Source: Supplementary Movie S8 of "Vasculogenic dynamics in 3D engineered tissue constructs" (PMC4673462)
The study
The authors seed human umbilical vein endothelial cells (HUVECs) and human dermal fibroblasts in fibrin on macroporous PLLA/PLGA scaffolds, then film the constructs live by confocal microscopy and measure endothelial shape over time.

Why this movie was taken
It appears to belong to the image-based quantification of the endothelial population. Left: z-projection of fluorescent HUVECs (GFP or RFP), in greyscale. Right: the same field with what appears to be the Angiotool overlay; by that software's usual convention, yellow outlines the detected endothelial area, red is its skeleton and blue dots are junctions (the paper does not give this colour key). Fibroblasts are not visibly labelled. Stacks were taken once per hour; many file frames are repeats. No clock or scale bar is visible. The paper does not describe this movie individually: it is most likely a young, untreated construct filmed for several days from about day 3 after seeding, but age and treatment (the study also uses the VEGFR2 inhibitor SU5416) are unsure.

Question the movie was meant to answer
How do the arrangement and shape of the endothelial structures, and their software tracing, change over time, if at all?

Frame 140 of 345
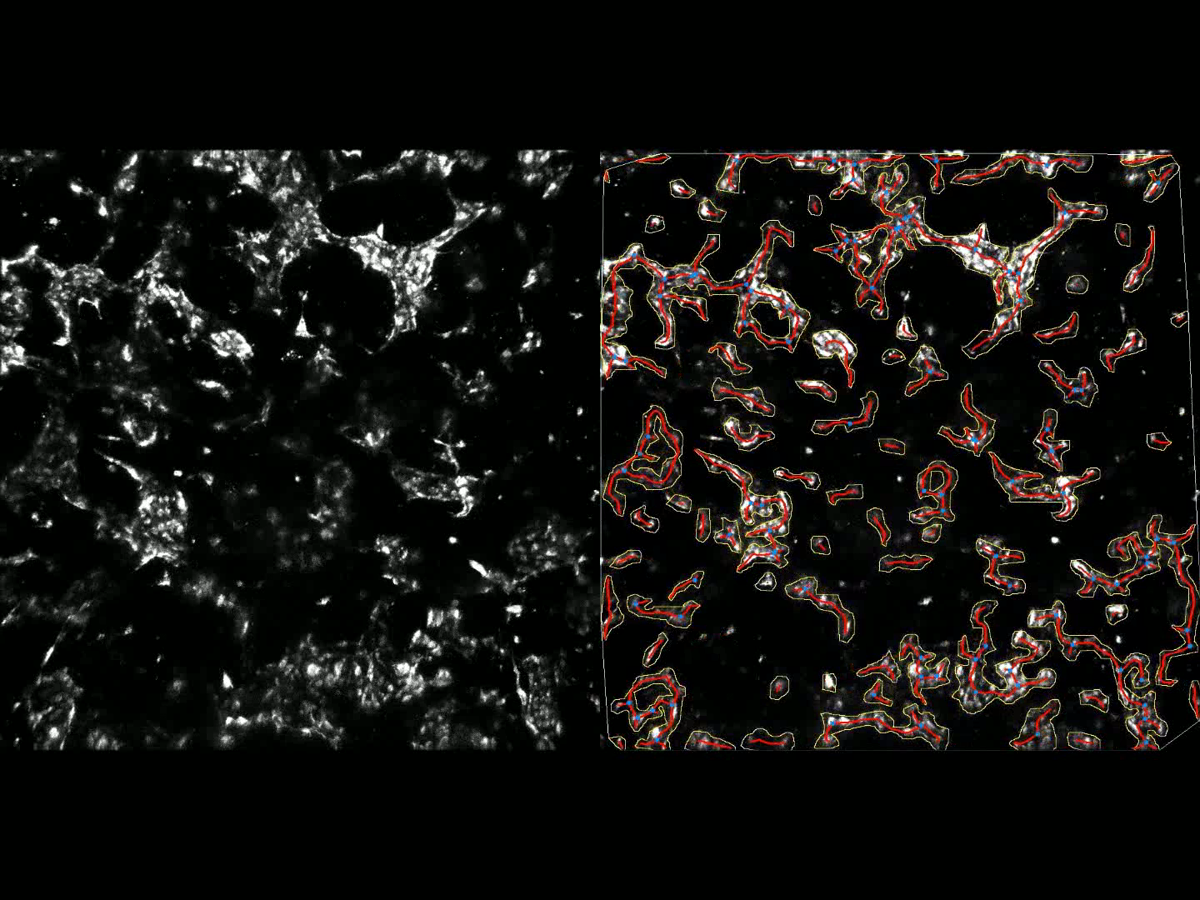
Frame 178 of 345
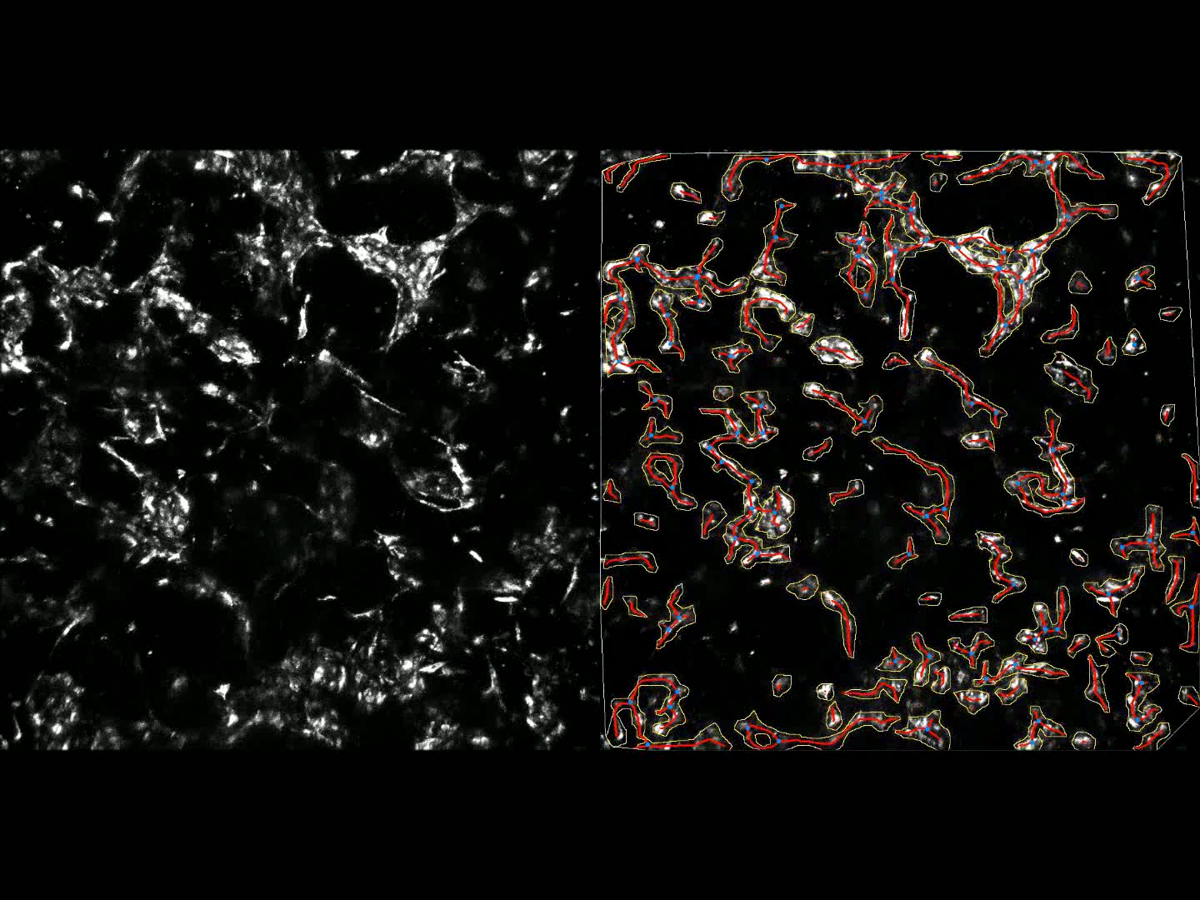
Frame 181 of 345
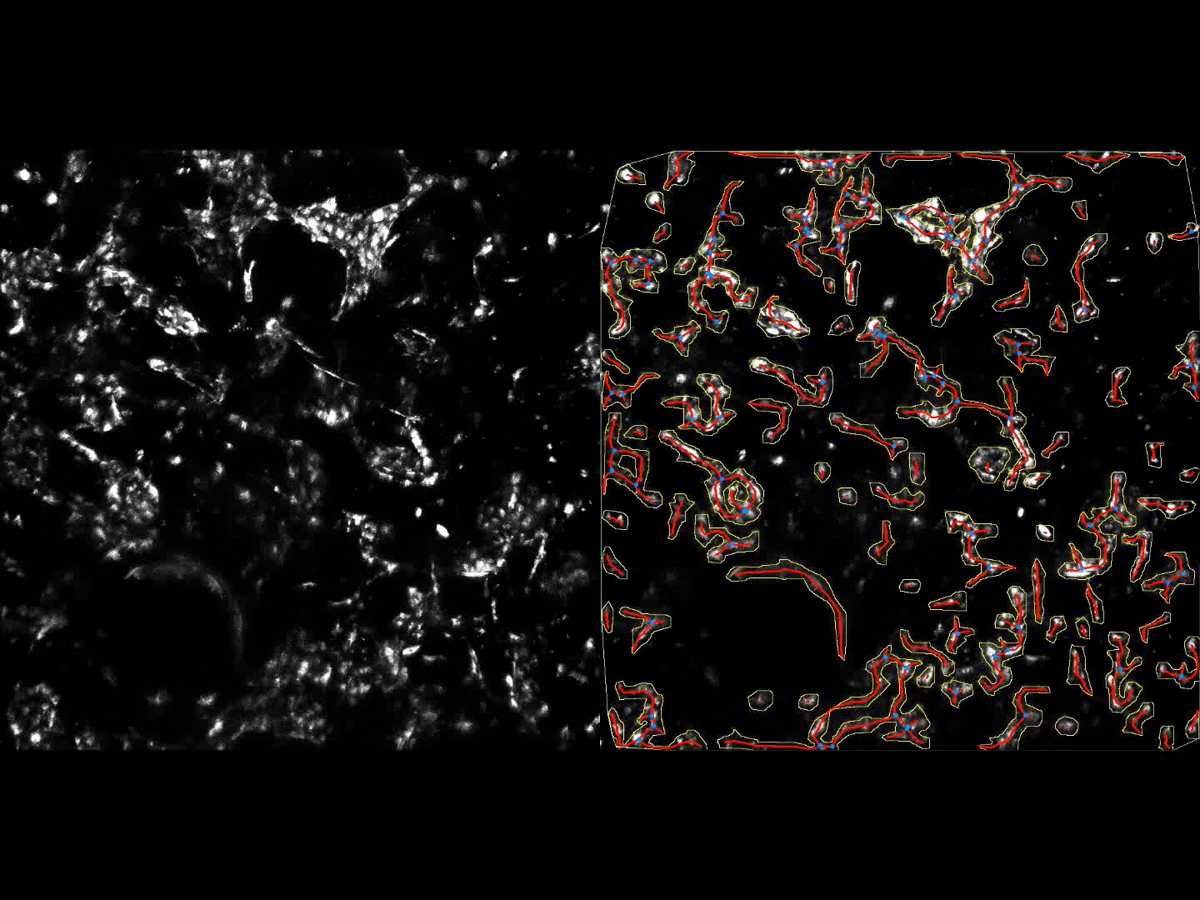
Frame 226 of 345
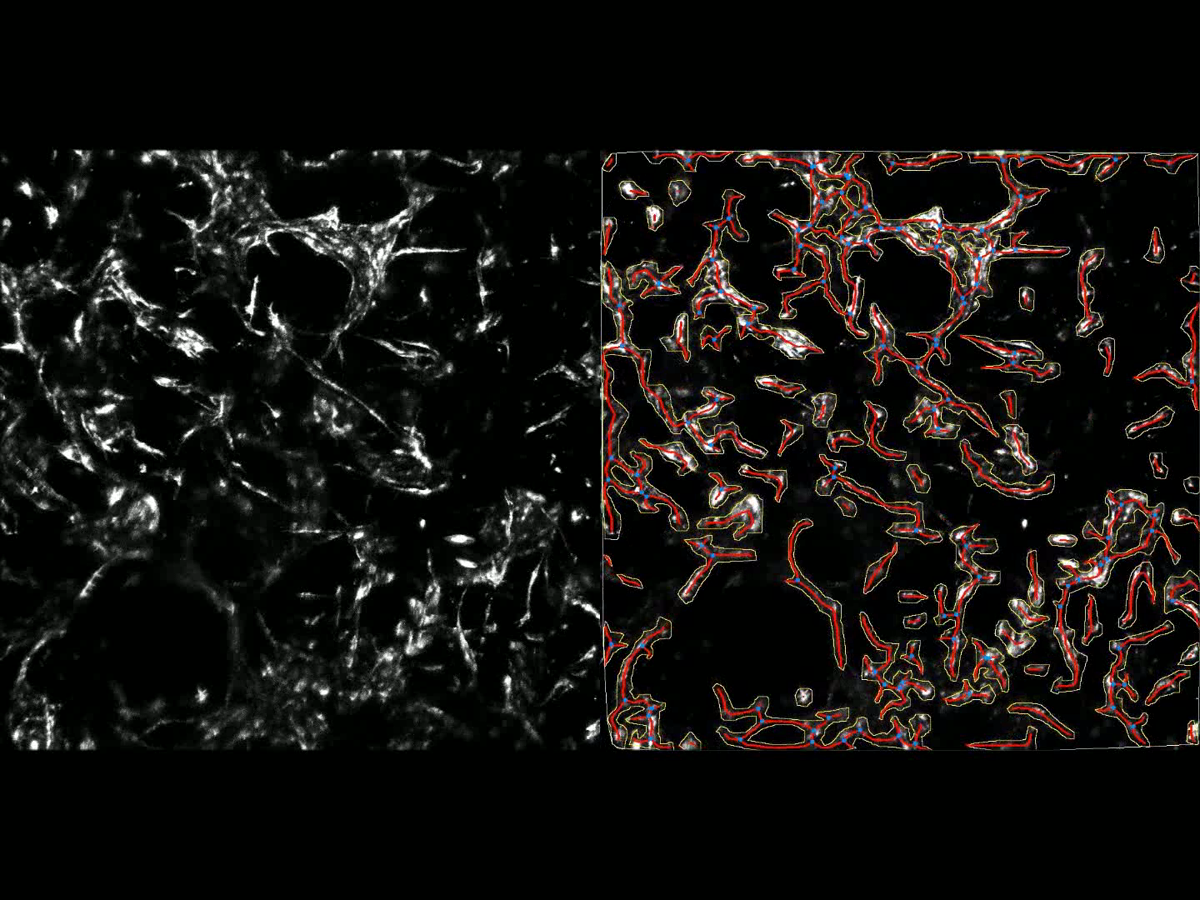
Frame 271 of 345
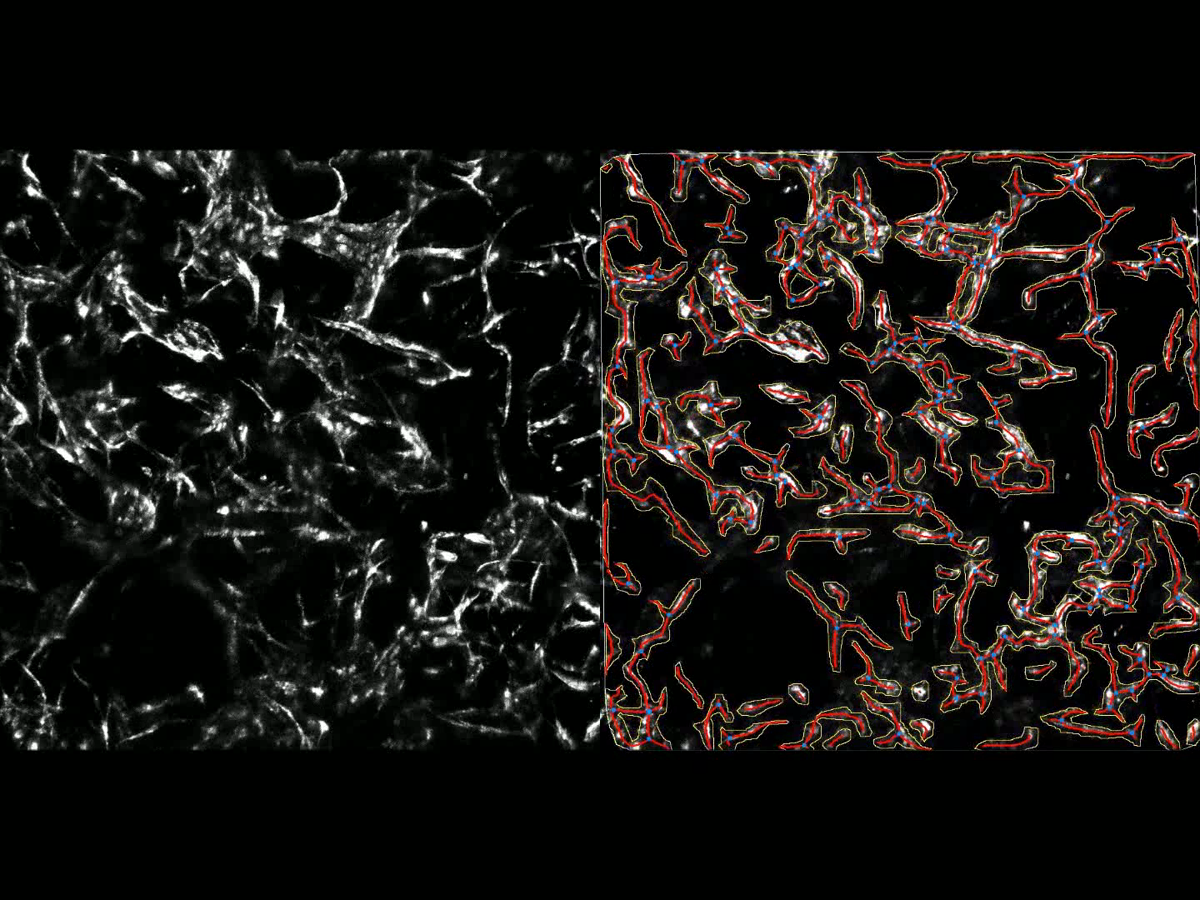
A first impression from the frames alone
A lone cell in a gap appears to become the seed of a later trunk-to-mid-field bridge. Seen: a small isolated endothelial object in the gap is short or triangular around frames 127-147 and a long upright spindle by frame 166. It stays in nearly the same relative place after the jump, touching the trunk and separating repeatedly. By frames 283-303 the strand in this position is continuous with the trunk above, then with the mid-field hub below. Inferred: an early unattached cell may act as a pioneer, polarising along the future axis tens of time points before a cord forms, so the cord is built onto it rather than sprouting wholly from the trunk. Identity across repeats and across the jump is probable, not proven.

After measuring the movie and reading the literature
A stranded endothelial cell becomes part of a bridge
In one lab-grown tissue, a small body of blood-vessel cells that came away from a retracting spur sat alone in a gap for about two days, stretched upright, was joined by other cells, and ended up within a new link across that gap.

What cannot be claimed comes first: nothing here shows that the lone body causes or guides the bridge. That needs ablation, cell-by-cell labels and the z-stacks, and the population measurements give little support.

S8 is the untreated control of the inhibitor experiment, about 92 hourly stacks from day 3; it is the control half of Movie S7 and Fig 5A. The single jump falls after 48 stacks, at the media change described in the Methods.

The object is real (1 of 1 tracked). Overlap tracking follows it without a break from f38 to f278, with nearly the same length, area and angle on either side of the jump. It is compact, then stretches and shortens, and from f165 is an upright spindle 42-56 px long, roughly 150 um on a scale estimated from Fig 5. It does not touch the trunk repeatedly: from t20 to t61 its top stays clear of sizeable neighbours. Whether it is one cell is unknown.

Its history matters. At f27-34 it belongs to a spur from the trunk, while red material from the cluster below reaches close to it; a complete link is not proven. By f45 these have come apart into round bodies, one of which becomes the spindle. So it is a leftover of a retracting structure and not a scout in fresh ground.

The later cord is pieced together. A red piece joins below at t62, a side link meets the top at t63-66, the trunk merges by t74, and the hub connects at about t78-80. In the two-colour version one green body appears beyond the lower tip at t70-74, overlies the strand at t75-76, and the green then lies higher up to t79. This suggests that another cell moves along the strand, but the side link is green too, so the last steps are ambiguous, and depth overlap is possible. Trunk and spindle are both red, so the share of the original body in the final strand is unknown.

Elsewhere the pattern is weak. Isolated spindles align with the late strand at two of three times tested, which stationary cells would also produce, and only about 3 of 20, 1 of 26 and 1 of 27 are mostly covered by large late components. Of 32 bodies isolated at t49, 15 merge and 15 remain alone. One of three independent movies, S6, shows a lone spindle met and kept by a sprout.

The paper describes anastomosis and cluster thinning and does not mention this event in what I read. Elongated cells as cues for network assembly are a known idea. What remains is one well-followed example of a known kind.

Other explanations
1. Instructive pioneer that causes the bridge (about 15%, as an extra claim). For: long polarisation before attachment; lies in the strand. Against: the flanking structures already reached into this gap at t5-t8; alignment confounded; few other isolated spindles end in large strands; no ablation.
2. Bystander swallowed by growth that would have crossed anyway (about 45%; compatible with the incorporation seen). For: the whole network sprouts then, and 15 of 32 isolated bodies merge by t90. Against: both ends join onto the spindle itself (1 of 1).
3. Original body lost and replaced by trunk cells, the first reader's refuter (about 15%). Against: unbroken track to t73. For: from t68 the thick red part shifts towards the trunk margin and trunk cells may have come down; both are red, so colour cannot decide.
4. Jump, repeated frames or overlay (<3%): excluded by de-duplication, registration and the same event in S7.
5. Overlap of different depths (10-20%) for the contacts and the green body: cannot be tested in projections.

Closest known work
Nearest opened: PMC4133044 (passages). A model compared with endothelial cultures; says elongated spindle cells are considered indicative of later network assembly, cells bridge lacunae along strain lines, and connections form while others break. It cites Szabo 2007 on attraction to elongated structures (not opened). Same: elongated cell as cue, links breaking and forming. Differs: simulation and compliant substrates. Left as new: one worked example, a body freed from a retracting spur, followed hourly into a bridge in 3D co-culture.
PMC4673462 (source, opened): same field; junctions by anastomosis and cluster thinning; no stranded body described.
PMC6594931 (abstract only): endothelial overtaking and U-turns in aortic sprouts, akin to the green body's movement; no lone body.
PMC5405983 (passages): zebrafish eye vessels; no close match.
Seven searches of ten were run; none returned the exact case, which does not prove absence from print.

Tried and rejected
Repeated frames or the jump as the cause: rejected. Object vanishing and being replaced: no break found to t73. Repeated touching of the trunk: not seen from t20 to t61. GFP body arriving through the side link: my first reading; the green-excess maps show it appearing below the lower tip, with separate green staying in the side link. Population seed test: orientation effect confounded and not significant at t53; occupancy null in a check and weak in a check. A complete early link at t6-t8: not proven, so the claim is narrowed to a spur that nearly meets material from below. S2: only suggestive.

